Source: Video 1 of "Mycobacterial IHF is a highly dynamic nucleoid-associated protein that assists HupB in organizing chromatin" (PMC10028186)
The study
The authors use live fluorescence imaging, super-resolution microscopy and in vitro DNA-binding assays in Mycobacterium smegmatis to ask what two DNA-binding proteins, msIHF (mycobacterial integration host factor) and HupB, do in chromosome organization.

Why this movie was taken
It is part of the basic description of where msIHF is in live cells. The strain makes msIHF fused to EGFP (green) in place of the native protein; HupB is present and, as far as can be told, no drug is added. Cells grow in liquid 7H9 medium in a microfluidic chamber on an inverted widefield microscope with a 100x objective. The blue background is probably the transmitted-light image (not stated). Single panel; 76 frames, 10 min apart, printed clock 0 to 750 min. Scale bar 2 µm.

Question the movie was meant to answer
How is the msIHF-EGFP signal arranged inside the cells, and how, if at all, does that arrangement change as cells grow and divide?

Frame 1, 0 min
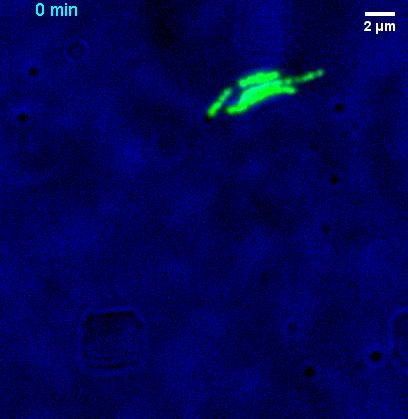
Mycobacterium smegmatis is a rod that elongates at its poles, usually faster at the older one, and carries its roughly 7 Mb chromosome as a long nucleoid running down the cell axis. Nucleoid-associated proteins help fold this DNA; msIHF and HupB are two abundant ones in mycobacteria. Because msIHF-EGFP replaces the native protein and msIHF binds DNA, the signal should report where msIHF sits on the chromosome, provided the fusion works normally. Each generation the cell must copy this DNA, separate the two copies and place a septum between them, so the movie asks whether msIHF stays spread along the nucleoid or gathers and disperses during that cycle.

At the start, a handful of cells lie side by side in a small clump, probably recent relatives, since mycobacterial daughters tend to stay together. All carry msIHF-EGFP. In the two outlying cells the protein forms a narrow axial band about 2–3 µm long with brighter beads along it, fitting a nucleoid unevenly loaded with or compacted around msIHF. In the crowded middle, overlapping and saturated signal hides individual nucleoids. No growth or division can be judged yet; this is the baseline.

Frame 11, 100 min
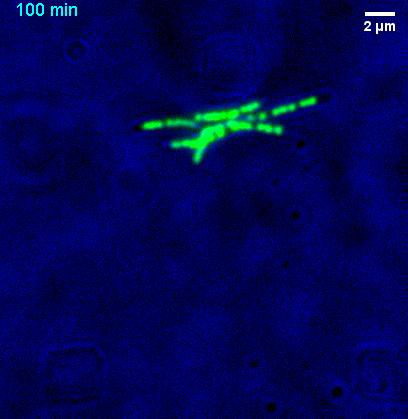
The cells are elongating, and their msIHF-coated chromosomes lengthen and separate with them. End to end, the clump stretches from about 8 to 12 µm. The outlying cell that lay at an angle swings into line by 50 min, and its msIHF band grows from roughly 2.3 to nearly 4 µm, then resolves into a brighter outer and a dimmer inner segment. In the opposite outlying cell the band grows from about 2.8 to 4.8 µm. A gap near its inner end is there from the first minutes and simply persists, whereas a second gap opens toward its outer end by 100 min; another interrupts the lower edge. Sister nucleoids moving apart would explain the new gaps, but the outlines are too faint to say whether septa have formed, and some gaps may just lie between neighbouring cells.

msIHF stays beaded along the axis throughout, with no lasting dispersal, as expected if it remains DNA-bound during growth. Dark tips beyond the signal at the outermost poles are probably DNA-free cytoplasm. The fork emerging from 50 min is probably two adjacent cells growing and splaying apart rather than one branching cell.

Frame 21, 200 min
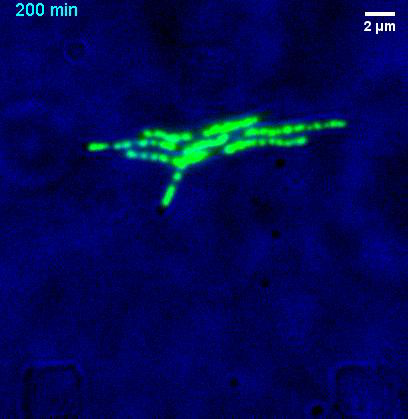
The cells keep elongating, and their msIHF-coated nucleoids stretch and repartition: the clump grows from about 12 to 17 µm, and crowded cells slide into staggered, nearly parallel files. Along the upper edge, a gap opens in the msIHF band by 120 min and widens to roughly 1 µm, consistent with sister nucleoids separating or two daughters sliding apart. No septum can be confirmed.

msIHF does not keep one fixed pattern. The lower fork arm more than doubles, from about 1.3 to 3 µm, and resolves into beads by 170–180 min, then by 200 min carries a compact outer rod beyond a small bead; the outermost cell on the same side changes similarly. The opposite outlying cells instead become long strings of beads. msIHF-rich DNA may be rearranging as chromosomes replicate and separate, although focus could blur beads together.

The lower-edge gap noted at 100 min largely fills in by 130 min, so that gap was not lasting nucleoid separation.

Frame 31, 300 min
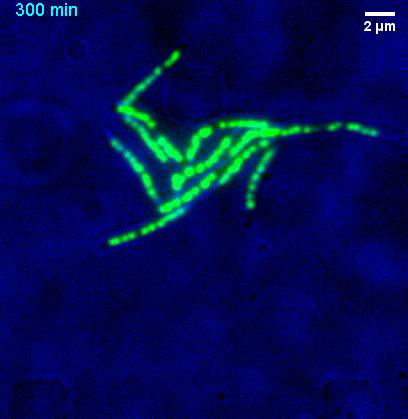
Several cells have divided and their daughters are now hinging apart. The outermost cell swings from in line to almost perpendicular between 200 and 220 min, while a beaded daughter at the opposite side kinks away from its file from 220 min and folds back by 270 min. In mycobacteria, such sharp bends follow septation, when the outer wall tears on one side but holds on the other. Growth then probably pushes the daughters further apart. The earlier fork may likewise be hinged sisters rather than neighbours simply splaying.

msIHF-bound DNA keeps extending: the upper daughter's signal grows from about 3 to 5 µm after its swing. The compact rods in the two outer daughters give way to bead strings, so compaction was temporary. In the centre, a thick rod along the upper edge splits by 280 min and bends at the gap by 300 min, fitting nucleoid segregation followed by division. Beads could mark local DNA folding or clustered msIHF; widefield blur cannot distinguish these.

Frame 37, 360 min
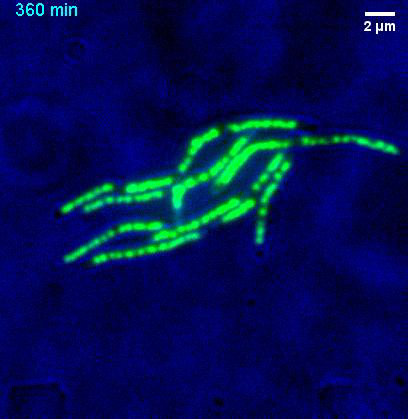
The daughters are coming apart, and loosely held cells are being reoriented. The long upper daughter is gone by 310 min, probably detached and carried off by the medium. The cell on the lower flank swings down about its inner end by 330–340 min, then lies almost alongside its neighbour; the paired cells above hold their angle until 350 min and drop within one frame. Such abrupt moves are too fast for growth, so flow or release from a hold probably contributes; I earlier credited growth too much for daughters swinging apart.

Growth continues underneath: the msIHF band of the hanging daughter lengthens from about 4 to 5.5 µm, and the upper-edge band from about 3 to 4.5 µm, leaving a dark, probably DNA-free tip. As the lower files separate from the centre, individual nucleoids show msIHF beads in both short rods and long strings, so beading is not confined to one cell length. In the far outlying cell, the gap seen at 300 min, about 4 µm from its free tip, largely fills, arguing against lasting nucleoid separation there. By 360 min a different gap opens about 7 µm from the tip, near where this cell meets the clump, while the cell is still straight.

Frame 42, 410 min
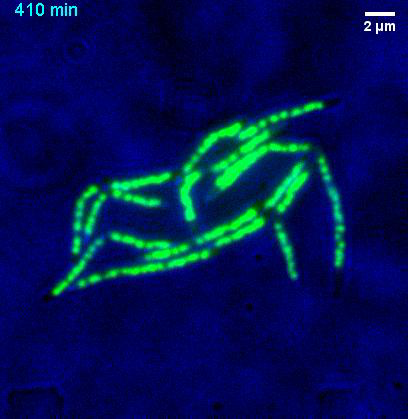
A round of cell separation is under way: daughters joined in line now hinge apart at gaps in the msIHF signal. The lower cell opposite the long outermost cell snaps from a smooth curve to a sharp kink by 370 min; its upper neighbour folds by 390 min. The long outermost cell drops to nearly perpendicular between 360 and 390 min, hinging at the gap that cleared near the clump by 360 min. The hanging daughter divides too: from one smooth arc at 370 min it folds by 380 min into an upper rod, lying beside its neighbour, and a lower beaded piece that now hangs alone. In mycobacteria, wall fracture after septation can bend daughters almost instantly, so I gave it too little weight at 360 min; flow probably contributes to the slower swings.

Growth continues, with the upper-edge msIHF band extending from about 4.5 to 6 µm beside a persistent dark tip, and the lowest bead string from about 7 to 9 µm. The central stub doubles in length, but probably partly by tilting into focus.

msIHF stays beaded along the axis before and after hinging, with no dispersal, suggesting it remains chromosome-bound through separation.

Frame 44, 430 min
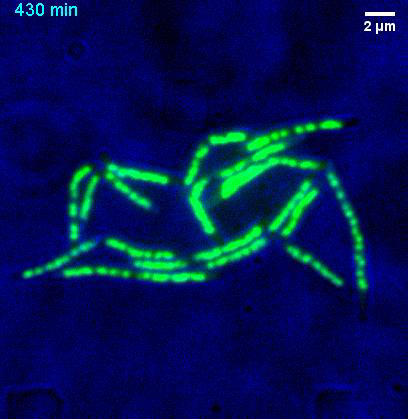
Cells keep growing and separating while still tethered, so the clump bends into open loops. In the arched cell along the upper edge, a gap appears in the msIHF band by 420 min, and the cell kinks beside it at 430 min, leaving a compact rod on one side and beads on the other. Gap before bend fits nucleoid segregation followed by septation and wall fracture, but the septum itself is not visible, and bending under load remains possible.

The hanging daughter swings out by roughly 40° in two similar steps, unlike the earlier snaps, so growth against its neighbours or flow is more likely than a new fracture. msIHF-bound DNA extends meanwhile: the long outermost cell's band goes from about 7 to 8 µm, and that of the upper-edge cell from about 6 to 6.5 µm. Both keep dark tips, probably DNA-free cytoplasm.

The upper-edge band now ends in a brighter short rod, and the lowest string carries thicker rods in its inner half. msIHF clustering therefore varies along a single cell, though focus may contribute.

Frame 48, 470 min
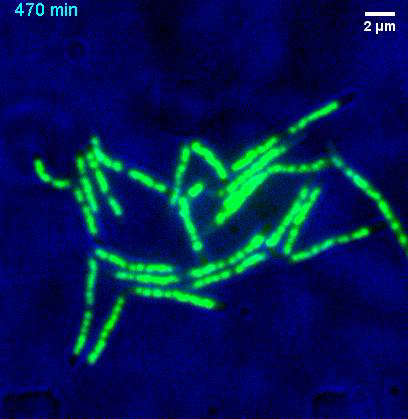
Another division finishes in the lowest file. Its msIHF-bound DNA shows a clear gap near mid-length from 440 min, and the cell stays nearly straight there until 460 min, then folds sharply within one frame. This order supports nucleoid segregation and septation followed by wall fracture. The cell just above swings down in the same step, so contact or flow probably carries it along. The inner-outer contrast I described within this file at 430 min may therefore be a difference between two sisters.

Among the far outlying cells, the outermost file bends only mildly at 450 min and folds sharply by 460 min at a gap between its two halves, probably another separation. In two other cells, msIHF bands part before any comparable fold: the upper-edge band lengthens from about 6.5 to 8 µm and parts near its middle by 460 min, as does that of the upper cell on the opposite side. The central kinked cell, however, was bent before its gap opened, so a bend alone does not prove division.

The hanging daughter swings steadily as its band grows from about 4.5 to 5.5 µm. msIHF stays axial and beaded throughout.

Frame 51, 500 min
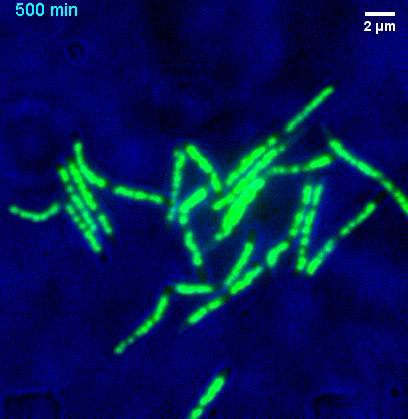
The clump is now breaking apart at its weakest joints. By 480 min the bridge between the far outlying cells and the lowest files gives way: the hanging outer cell is lost, the outlying cells pack nearly parallel, and the remaining files swing down. By 500 min a separate cell lies below, probably the dark-tipped member of the lowest file. Hinges left after wall fracture would be weak links, with flow or growth probably supplying the pull.

Division continues under these movements. The hanging daughter's msIHF band grows from about 5.3 to 6 µm and parts near its middle while the cell stays almost straight, consistent with nucleoid segregation ahead of any fold. Its inner neighbour instead bends beside a short msIHF rod. In the central kinked cell, the stub's band roughly doubles and a gap widens below the bend.

The upper-edge dark tip, which I called persistent, disappears by 490 min; tilt or focus may explain this. msIHF remains axial and beaded in attached cells and in the separate cell.

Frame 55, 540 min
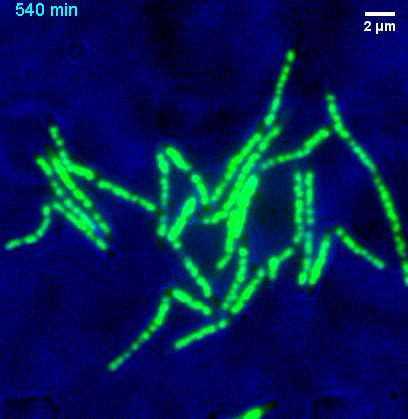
The hanging daughter completes the sequence anticipated at 500 min. Its two msIHF bands already lay apart, yet the cell stays straight through 510 min. It then folds sharply at that gap by 520 min, and the outer daughter keeps swinging until 540 min. Segregated nucleoids, then a probable septum and wall fracture, best explain this; flow or growth may drive the later swing. Both daughters' bands lengthen, from about 2.4 to 3.2 µm and from 2.7 to 3.9 µm, so growth continues after separation.

The upper-edge cell instead bends gradually at its older gap. Its dark tip is back at 510 min, supporting tilt or focus as the cause of its earlier loss. In the folded cell facing the crowded centre, msIHF-bound DNA lengthens from about 3.5 to 4.4 µm and opens a new gap by 540 min, before any fold there, so segregation is probably under way.

msIHF stays beaded and axial in the new daughters, with no dispersal.

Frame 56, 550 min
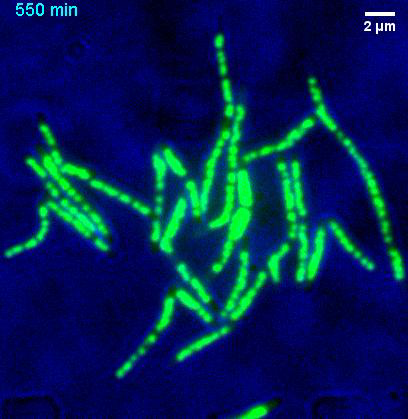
A joint in the crowded centre has given way, and the cells held by it swing as a group. The thick msIHF-bright body there, continuous at 540 min, now shows a narrow dark gap. Its upper half turns by about 30° while the lower half barely moves, and the upper files, including both halves of the gradually bent upper-edge cell, rotate by roughly 20–30° in the same direction. Wall fracture between two daughters could supply this sudden motion, with flow adding to it. However, the body is nearly twice as wide as the single files, so it may be overlapping or tilted cells whose boundary has only now turned into view.

The long outer string tied to these files is drawn inward by about 1 µm, most at its upper end, too fast for growth; the far outlying cells on the other side instead tilt slightly outward, so the pull is local to the swinging group. In the folded cell facing the centre, the new gap persists without a sharp fold, still fitting segregation before separation. msIHF keeps its axial beads in the swinging cells, so this movement shifts whole cells without visibly reorganizing their chromosomes.

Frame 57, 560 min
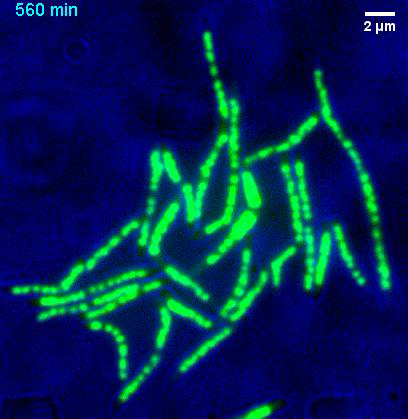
The far outlying cells swing as a connected group around their remaining link to the centre, turning by roughly 65° in 10 min. Their tethering file keeps its length (about 6.7 µm) and the angle of its outer fold, so the motion occurs mainly at the inner joint rather than by growth or new folding within the group. A compliant hinge left by an earlier division could allow this. Flow is the likeliest driver, because central cells nearby shift much less.

In the crowded centre, the two halves of the thick msIHF-bright body now hinge apart: the bend at their gap grows from roughly 35° to 60°, with both halves turning. That strengthens the case for a real joint between daughters over a boundary merely turned into view, though neither septum nor wall fracture is visible.

The msIHF-bound DNA stays axial and beaded through the swing, and dark, probably DNA-free tips show at the group's inner ends. Whole-cell movement again leaves the nucleoid pattern largely intact.

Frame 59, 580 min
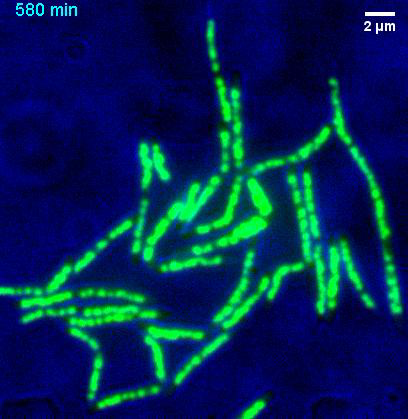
The clump is opening outward as several joints give way and tethered cells fan apart. The lower hanging file already had a gap in its msIHF-bound DNA and a mild bend of about 30°; it folds there to about 60° at 570 min and 90° at 580 min. This again fits segregated nucleoids, a probable septum, then wall fracture. One upper file shows a gap by 570 min and kinks beside it by 580 min. The halves of the thick central body also keep hinging, from about 60° to 90°, further supporting a real joint between daughters.

Two short cells still end to end at 570 min lie over 1 µm apart by 580 min, so their link has probably failed. Outlying cells move outward on several sides, suggesting growth pushing along tethered files as well as flow. In one of the paired straight files facing the outer string, a msIHF gap widens without a fold, probably an earlier stage of division. Beads remain axial throughout.

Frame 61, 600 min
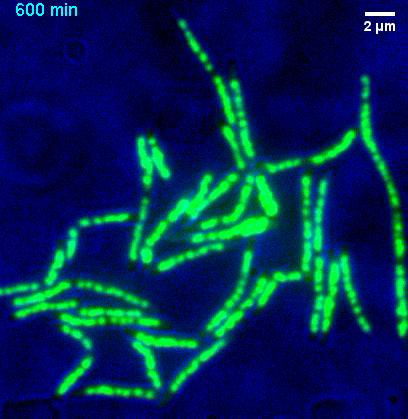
The file tethering the far outlying cells gives way near its middle. It is almost straight at 580 min, then bends to roughly 40° and finally 80°. A narrow msIHF gap is obvious only at the final bend, so nucleoid separation before folding is less certain here than in earlier divisions; a delayed wall fracture or buckling of a loaded cell could both fit.

The file linking the centre to the long outer string shows an earlier stage. Its msIHF-bound DNA parts into an inner beaded stretch and an outer thick rod, and the gap widens towards 1 µm as the file lengthens from about 6.2 to 7 µm without a sharp fold. The long string also extends, from about 16 to 17.5 µm, and moves outward, so growth probably helps spread the tethered cells.

The top file tilts mainly after 590 min, probably with flow contributing, and the separate cell is lost. msIHF remains axial throughout.

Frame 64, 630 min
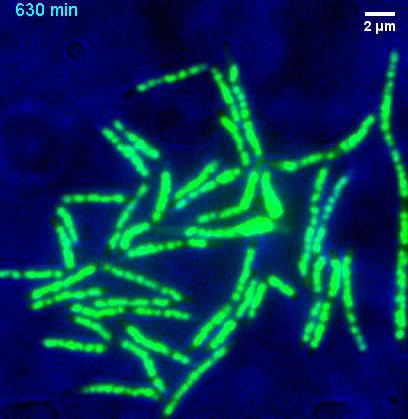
Several divisions reach cell separation close together. In the thick file left of the centre, the msIHF-bound DNA parts clearly by 620 min, then the halves swing to a new bend of about 45° by 630 min. This again fits segregation, a probable septum, then wall fracture. The beaded string among the outlying cells opens a gap and kinks in the same frame, so order cannot be resolved there. The tether folded at 600 min keeps its gap and sharp bend, favouring a wall fracture hinge over buckling.

The top daughter swings by about 80°, accelerating over three frames, while its msIHF band grows from about 3.8 to 4.6 µm; flow probably adds to growth. The short link to the paired straight files gives way by 620 min.

Gaps also open in both neighbouring files beside the outer string, suggesting related cells at similar cycle stages. Beads stay axial in the daughters, with no dispersal at separation.

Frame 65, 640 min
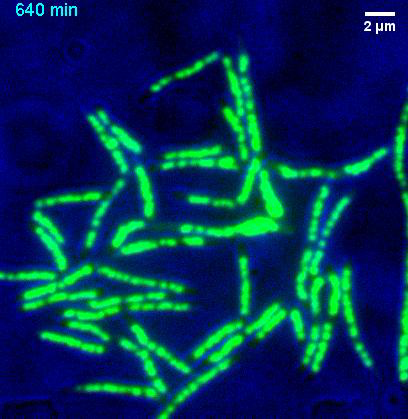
Joints left by recent divisions are letting tethered cells turn several ways at once. The thick file that parted at 620 min opens further, from about 45° to 65°, mainly as its upper half rotates, which strengthens the case for a hinge between daughters. The two cells beside the central msIHF-bright bodies swing together until nearly level. Below the centre, a short pair and its neighbour turn too, while the cell above becomes almost upright and shows a dark, probably DNA-free tip.

The long outer string shifts by about 3 µm, too far for growth alone, so flow probably carries it. Its linking file turns by roughly 20° but keeps a bend of about 30° at the clear msIHF gap; the wall there may still be intact, or tension may be limiting folding. In the neighbouring straight file, a clearer gap now comes with a slight offset, probably an approaching separation.

msIHF beads stay axial despite these movements.

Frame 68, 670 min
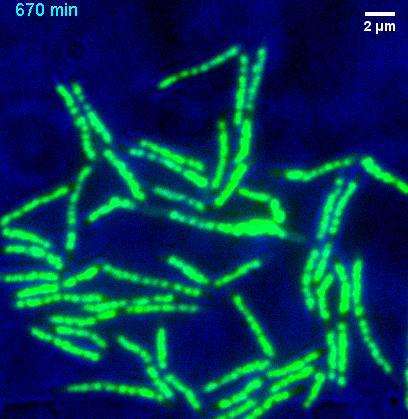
Loss of the long outer string probably frees the file that linked to it. The string slides almost out of view at 650–660 min, and in the same step the linking file's outer daughter swings past straight; by 670 min the joint bends about 45° the opposite way. That reversal favours a compliant hinge that tension had held open over the intact wall I considered at 640 min.

Two other cells reach separation. The file beneath the central bright body drops away and folds by 660 min at a break in its msIHF signal, opening to about 60°. Among the lower outlying cells, a beaded file with an earlier gap kinks by 660 min and bends further by 670 min, again fitting segregation before wall fracture. One thick central body becomes an elbow at 670 min as the upper files rotate, so division and unmasked overlap remain possible.

The top daughter's msIHF-bound DNA extends from about 5 to nearly 6 µm, axial and beaded, with no dispersal.

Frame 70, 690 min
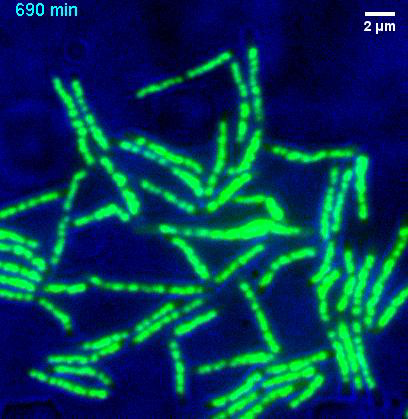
The top daughter reaches its own division cycle: its msIHF-bound DNA extends from about 6 to nearly 7 µm and parts near mid-length by 680 min. The gap is clear by 690 min while the cell stays straight, fitting nucleoid segregation before any wall fracture.

One of the paired straight files shows the later step. It holds its line beside its neighbour until 680 min, then by 690 min its lower daughter has swung out sideways about its upper end, at the long-standing msIHF gap. A move within one frame favours a probable wall fracture over growth.

The joint in the linking file opens further, from about 45° to nearly 90°, supporting a compliant hinge. Among the lower outlying cells, two parallel files swing up together by 680 min, and a long beaded cell below them is lost by 690 min, probably to flow.

msIHF remains axial and beaded through both segregation and these movements.

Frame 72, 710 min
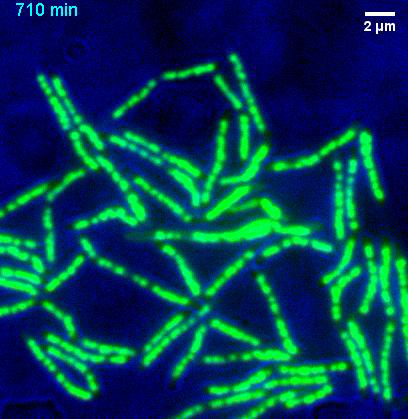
The top daughter now reaches the step after nucleoid segregation. It is straight at 690 min despite its clear msIHF gap, then bends there to roughly 15° and about 25° by 710 min. Segregation before the fold again fits septation, but a bend this gradual could be a loaded, still partly intact wall rather than a sudden fracture. The file beside the left-hand stack folds further, from about 15° to 40° and then nearly 60°, also at a pre-existing gap.

The arched cell below the central bright body is only growing: its msIHF-bound DNA extends from about 4.5 to 5 µm, and the notches along it stay shallow, far less dark than the gap in the top daughter, so separated nucleoids cannot yet be claimed there.

Whole groups turn too. The linking file and its outer daughter rotate together by 15–25° while their joint stays near 90°, and several lower files swing as tethered units, so flow or pushing by growing neighbours probably contributes. msIHF stays axial and beaded, with no dispersal.

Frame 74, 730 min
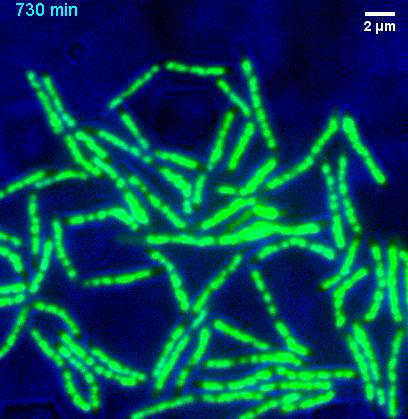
Two more cells pass from nucleoid segregation to daughter separation. The long beaded file in the open area on the left has only a narrow msIHF gap and is nearly straight there at 710 min; it folds to about 50° by 720 min and 85° by 730 min as the gap widens. Its inner end also pulls away from the neighbouring junction, so release of that contact or flow may have helped a probable wall-fracture hinge open. Among the upper paired files, another gap clears by 720 min, then the outer daughter swings to about 40°.

The top daughter bends further, from about 25° to 45°, in two steps. Its steady opening fits a partly held joint loaded by flow or growth. In the lower centre, an msIHF gap widens with only a slight bend, probably an earlier stage.

The arched cell keeps extending, to about 5.5 µm, but its msIHF notches stay shallow and change place from frame to frame, as beads that merge and part would do, so segregation still cannot be called there. msIHF stays beaded and axial in the folding cells.

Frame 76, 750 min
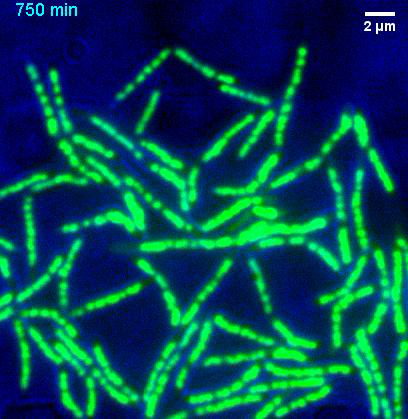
The arched cell beneath the central bright body probably reaches daughter separation now. Its outline stays a smooth arc through 740 min, but at 750 min a gap splits its msIHF-bound DNA near mid-length and the outer half has swung into a kink of about 40° there. This gap does not match the main notch of 710 min nearer the outer end, and it only becomes clear in the same frame as the kink, so the movie cannot show that its nucleoids parted first; probable wall fracture or bending under load could both fit. In the lower centre, the cell with the widening gap bends further, to about 40°, while in the right-hand outer daughter a new gap opens with little bend, probably an earlier stage.

The upper loop opens: after 740 min its left link fails and the freed cell swings by roughly 40°. The top daughter's joint bends to about 75°, and the neighbouring long file turns about 15° per frame, suggesting flow or growth rather than fracture.

Across the movie, msIHF stays axial and beaded without lasting dispersal. Its beads, rods and gaps rearrange with growth and nucleoid segregation, consistent with persistent chromosome association, though widefield imaging cannot show what each bead contains.

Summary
*M. smegmatis* rods elongate, separate their chromosomes and divide, while msIHF-EGFP marks the nucleoid throughout as an axial row of beads, short rods and gaps. DNA copying must accompany this but is not reported by any marker here. At 0 min a handful of cells form a clump about 8 µm long. They elongate through 200 min, and their msIHF-bound DNA stretches and resolves into beads; the msIHF-covered area doubles roughly every 2.5 h and rises about 26-fold overall, despite lost cells. From about 200–300 min, daughters begin to hinge apart, probably by wall fracture after septation, and more rounds follow at about 360–410, 460–520 and 570–750 min. Often a gap in msIHF precedes the fold: the long outermost cell's gap opens by 360 min and it hinges there from 370 min, the hanging daughter's DNA has parted by 500 min and the cell folds by 520 min, and the top daughter's parts by 680–690 min and bends from 700–710 min. Some folds come first or in the same frame, and septa are never visible. Growth, flow and failing joints swing or release cells, so the clump opens from about 480 min. By 750 min dozens of progeny, still beaded, crowd the field.

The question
MsIHF lies along the long axis as a discontinuous, beaded band that mostly fills the cell but often leaves dark tips at the poles. Its overall arrangement persists through growth and division, without lasting dispersal. The details change: bands lengthen, beads and rods interconvert, and gaps open where nucleoids probably segregate (410, 550, 640 and 750 min; 440–520 and 680–710 min in sequence). In the same study's msIHF-EGFP movie with novobiocin, similar beads fuse into smooth, nearly continuous bands by 390–430 min, so the beading here probably reflects the state of the chromosome rather than the optics alone. HupB-EGFP likewise forms foci that merge and part before sisters separate (PMC5676037). The movie therefore answers clearly for the overall pattern and only partly for its dynamics. Saturation, overlap and focus obscure the 0 min clump and the central bright bodies, bead movement cannot be tracked over 10 min intervals, and without a DNA marker chromosome association is inferred.

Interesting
First, compact rods and bead strings coexist in related cells, and rods in two outer daughters at 200 min become strings by 300 min. Chromosome compaction may vary with replication. Confidence is low to moderate, because tilt and focus could contribute. Imaging msIHF with a replisome marker and a DNA stain in z-stacks would test this.

Second, dark tips occur at only some poles, about 1–1.7 µm long at 410 min. DNA-free ends are expected, since HupB-marked nucleoids fill about 75% of cell length (PMC5676037), but the fast-growing pole may also outrun its nucleoid. The asymmetry is fairly secure, though tilt made one tip disappear temporarily, and its link to pole age is a guess. Tracking pole age with a pulse of fluorescent cell-wall label and a cytoplasmic marker would help.

Third, some joints snap within one frame (470 and 520 min), whereas the top daughter's opens gradually to about 75° by 750 min. Wall strength or external load may differ. Confidence is moderate that speeds differ and low on cause. Faster imaging with a membrane dye, with flow on and off and in wall-hydrolase mutants, could separate these.

